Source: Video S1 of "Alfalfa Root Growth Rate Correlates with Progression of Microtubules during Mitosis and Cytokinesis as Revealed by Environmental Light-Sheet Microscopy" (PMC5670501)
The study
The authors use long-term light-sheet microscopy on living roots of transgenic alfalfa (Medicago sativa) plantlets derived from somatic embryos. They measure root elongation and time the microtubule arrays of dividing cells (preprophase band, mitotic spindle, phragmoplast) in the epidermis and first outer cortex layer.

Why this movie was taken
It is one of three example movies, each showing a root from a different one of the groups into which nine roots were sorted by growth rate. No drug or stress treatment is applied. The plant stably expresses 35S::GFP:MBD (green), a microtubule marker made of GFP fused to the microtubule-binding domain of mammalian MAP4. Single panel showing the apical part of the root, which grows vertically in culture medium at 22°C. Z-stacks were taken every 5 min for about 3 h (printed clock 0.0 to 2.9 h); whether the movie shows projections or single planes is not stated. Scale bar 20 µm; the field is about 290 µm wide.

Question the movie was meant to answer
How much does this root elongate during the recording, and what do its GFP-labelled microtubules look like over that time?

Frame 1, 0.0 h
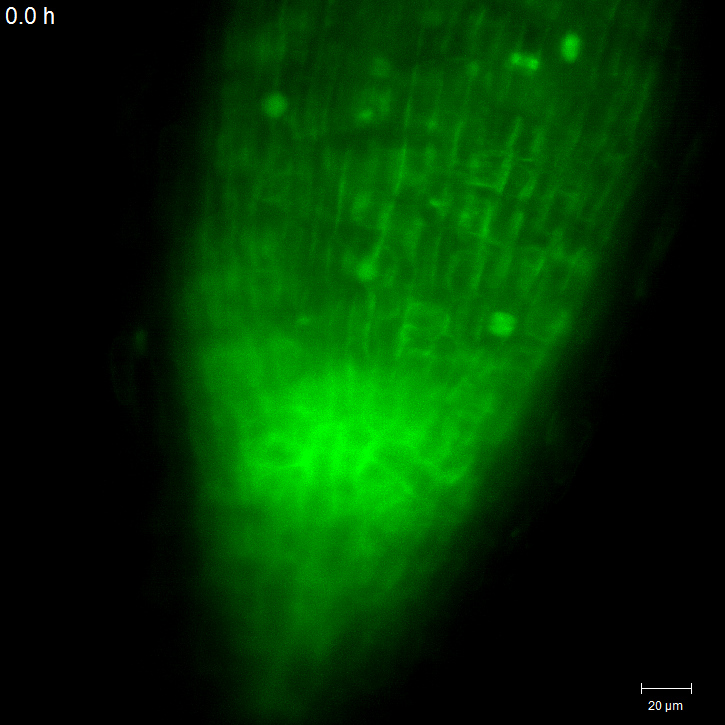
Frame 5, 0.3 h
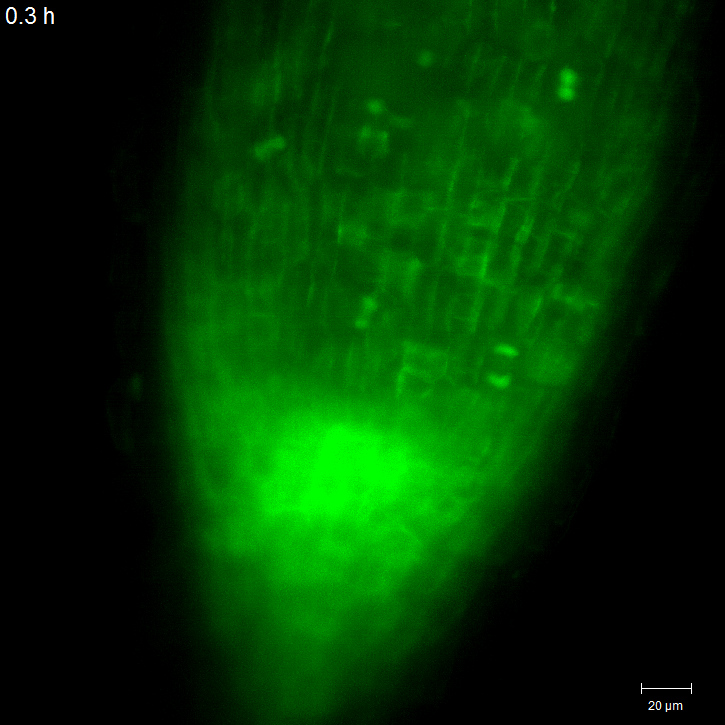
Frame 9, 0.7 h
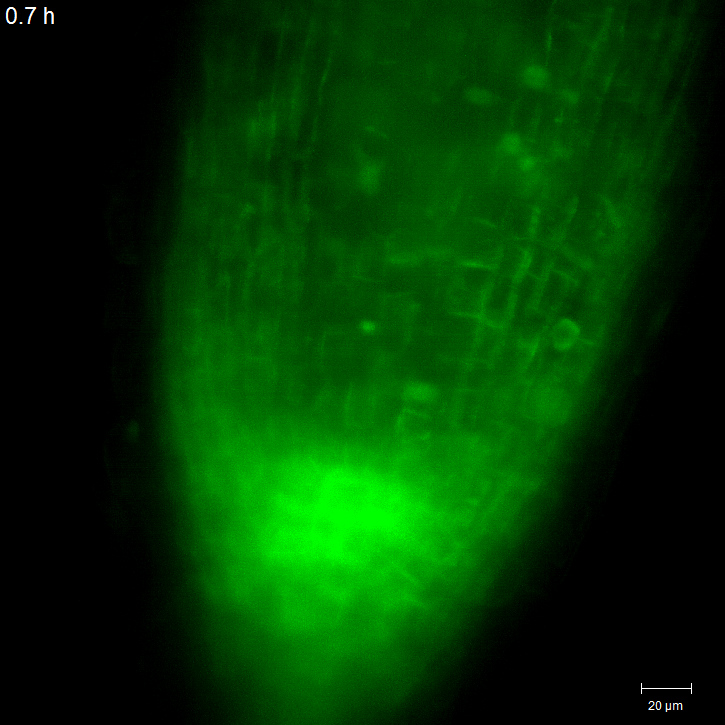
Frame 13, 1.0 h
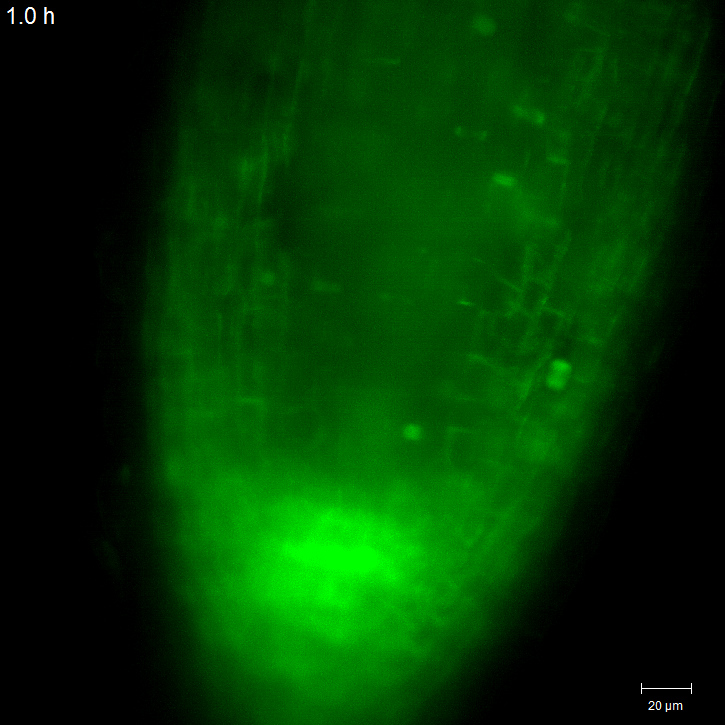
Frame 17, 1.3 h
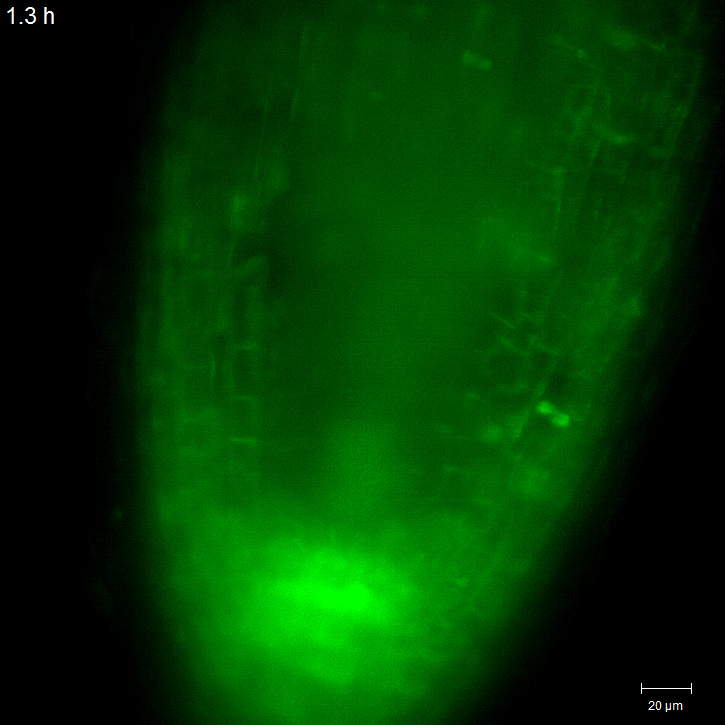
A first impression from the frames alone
Two nearby meristem cells seem to divide longitudinally within minutes of each other. Frames: each cell starts with a compact array that opens into two bodies parting along the root axis. The flank pair goes from about 12 to 18-19 µm (frames 4-8). The central pair goes from about 7 to 17 µm (frames 5-8), and its upper member persists to frame 10. Separation slows before the label vanishes, and no transverse bar ever forms between the parting bodies. In the transverse divisions of this movie the order is reversed: the axial lobes draw together and then a cross bar appears. Established knowledge: two parting edges that disappear fit a ring phragmoplast reaching the parental walls. Inference: the plates run parallel to the root axis. Because early frames view outer files roughly face-on, the new walls may be anticlinal and add files around the circumference. Two such cells at a similar distance from the cap would suggest a local zone of file doubling in a fast-growing tip. The notes treat only the flank cell as a longitudinal division.

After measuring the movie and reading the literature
Some alfalfa root cells divide lengthwise near tip
In a growing alfalfa root, two cells about 59 µm apart near the tip divided lengthwise about five minutes apart, and similar lengthwise divisions appear in the paper's medium- and slow-growing example roots, so they are not tied to fast growth.

Most root meristem cells divide across their file, which lengthens it. A division along the file can instead add a file. The first reader proposed that two cells near the tip of this fast-growing alfalfa root divide lengthwise.

What could not be tested comes first. Without the z-stacks, a wall marker or later file counts, neither the kind of wall nor any gain of files can be shown, and no new wall could be identified afterwards.

What is seen is clear. Both cells (2 of 2) go from a body lying across the file to two bodies that part along it: 8.4, 12.6, 16.4, 18.6 µm in the flank cell and 7.7, 11.9, 15.9, 17.9 µm in the central cell one frame later. Both slow at the end. Two transverse divisions tracked with the same script do the reverse: an axial array condenses and widens across the file. Surrounding tissue stretches by at most 1.6 µm, so growth does not explain the parting. The flank pair follows its files (12-14° against 11-12°). The central pair fits less well, 13-23° against 2-6° for nearby files, though the root midline tilts about 12°.

The other movies support the reading. Video 3, the slow root, has three cases, including a ring that opens and breaks into end arcs. Two of these are up to about 20° oblique to local files. Video 2, the medium root, has two face-on rings and one probable axial opening; I missed them at first. Such divisions thus appear in all three example roots, which removes the suggested link to fast growth. With one root per group, rates cannot be compared. Two cells five minutes apart do not show coordination.

The best explanation is lengthwise cytokinesis, about 92% for the flank cell and 85% for the central cell. A radial wall is favoured for the central cell because it lies near the root midline, but this is inference; the tissue layer is unknown.

The source paper times division stages. All its figures and the example page of its supplement were viewed, and none addresses division orientation. The same laboratory later scored lengthwise phragmoplasts in Arabidopsis, more frequent in a katanin mutant. File-adding divisions are known in low-phosphate Arabidopsis and barley, while untreated Arabidopsis cortex keeps eight files. What remains new is modest: live examples in untreated alfalfa roots. Reslicing the z-stacks and counting files would settle the wall type.

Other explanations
1) Half-spindles of a transverse division moving apart (about 5%). For: bodies part along the root. Against: axial arrays in 2 of 2 tracked controls reach only about 12 µm total length, then form a cross bar; these part to 18 µm after lying across the file.
2) Two separate cells in one file whose arrays move apart (about 2%). Against: each pair comes from one body; flank frame 4 shows a joining box.
3) Tissue stretch or drift (under 1%). Against: measured stretch at most 1.6 µm over five intervals. Focus does move inward over the movie, so the disappearance may be partly focus loss.
4) Oblique plate (about 5% flank, 10% central). For: the central pair is 7-20° off the nearest files; an upper-left cell divides clearly obliquely. Against: the last central angle (13°) matches the root midline (about 12°).
5) Periclinal rather than radial wall: not excluded in either cell.

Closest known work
Nearest: PMC7296145 (opened, passages; same laboratory). Light-sheet movies of Arabidopsis roots with GFP-TUA6 separate transverse from longitudinal divisions by phragmoplast midzone perpendicular or parallel to the root axis, 'both radially or tangentially oriented', and link more longitudinal divisions in katanin1 to extra files. Same: readout, method, meaning. Differs: mutant Arabidopsis and mainly procambium, calyptrogen and lateral root zones. Left as new: only live examples in untreated alfalfa root tips.
PMC5996075 (opened): radial anticlinal divisions near the Arabidopsis tip raise cortex files from 8 to up to 16 under low phosphate; static 3D, nutrient cue.
PMC5519606 (opened): barley meristem cells away from the quiescent centre divide periclinally and add cortex files; fixed tissue.
PMC9515965 (opened): untreated Arabidopsis keeps exactly eight cortical cells along the meristem, while vascular cells increase in number; auxin or NPA induces anticlinal and periclinal cortical divisions. A contrast if our cells are cortex.
Medicago searches showed no live record of such divisions in the titles and openings returned.

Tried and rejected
Fast-growth link: rejected, 3 of 3 example roots show such divisions. Synchrony: one pair, no base rate. My earlier 'none in Video 2': wrong, withdrawn. New wall after frame 8: not identifiable. Orientation rate: by-eye count only, not used as a rate. The automatic two-body separations in a check partly pair neighbouring cells (V2a frames 3-7), so only the frame 10 value is used. Checks gave no output and were replaced by a check. Video 3 distances printed in a check used 0.38 µm/px; its bar gives 0.35, so its three cases part to about 10, 17 and 13 µm.

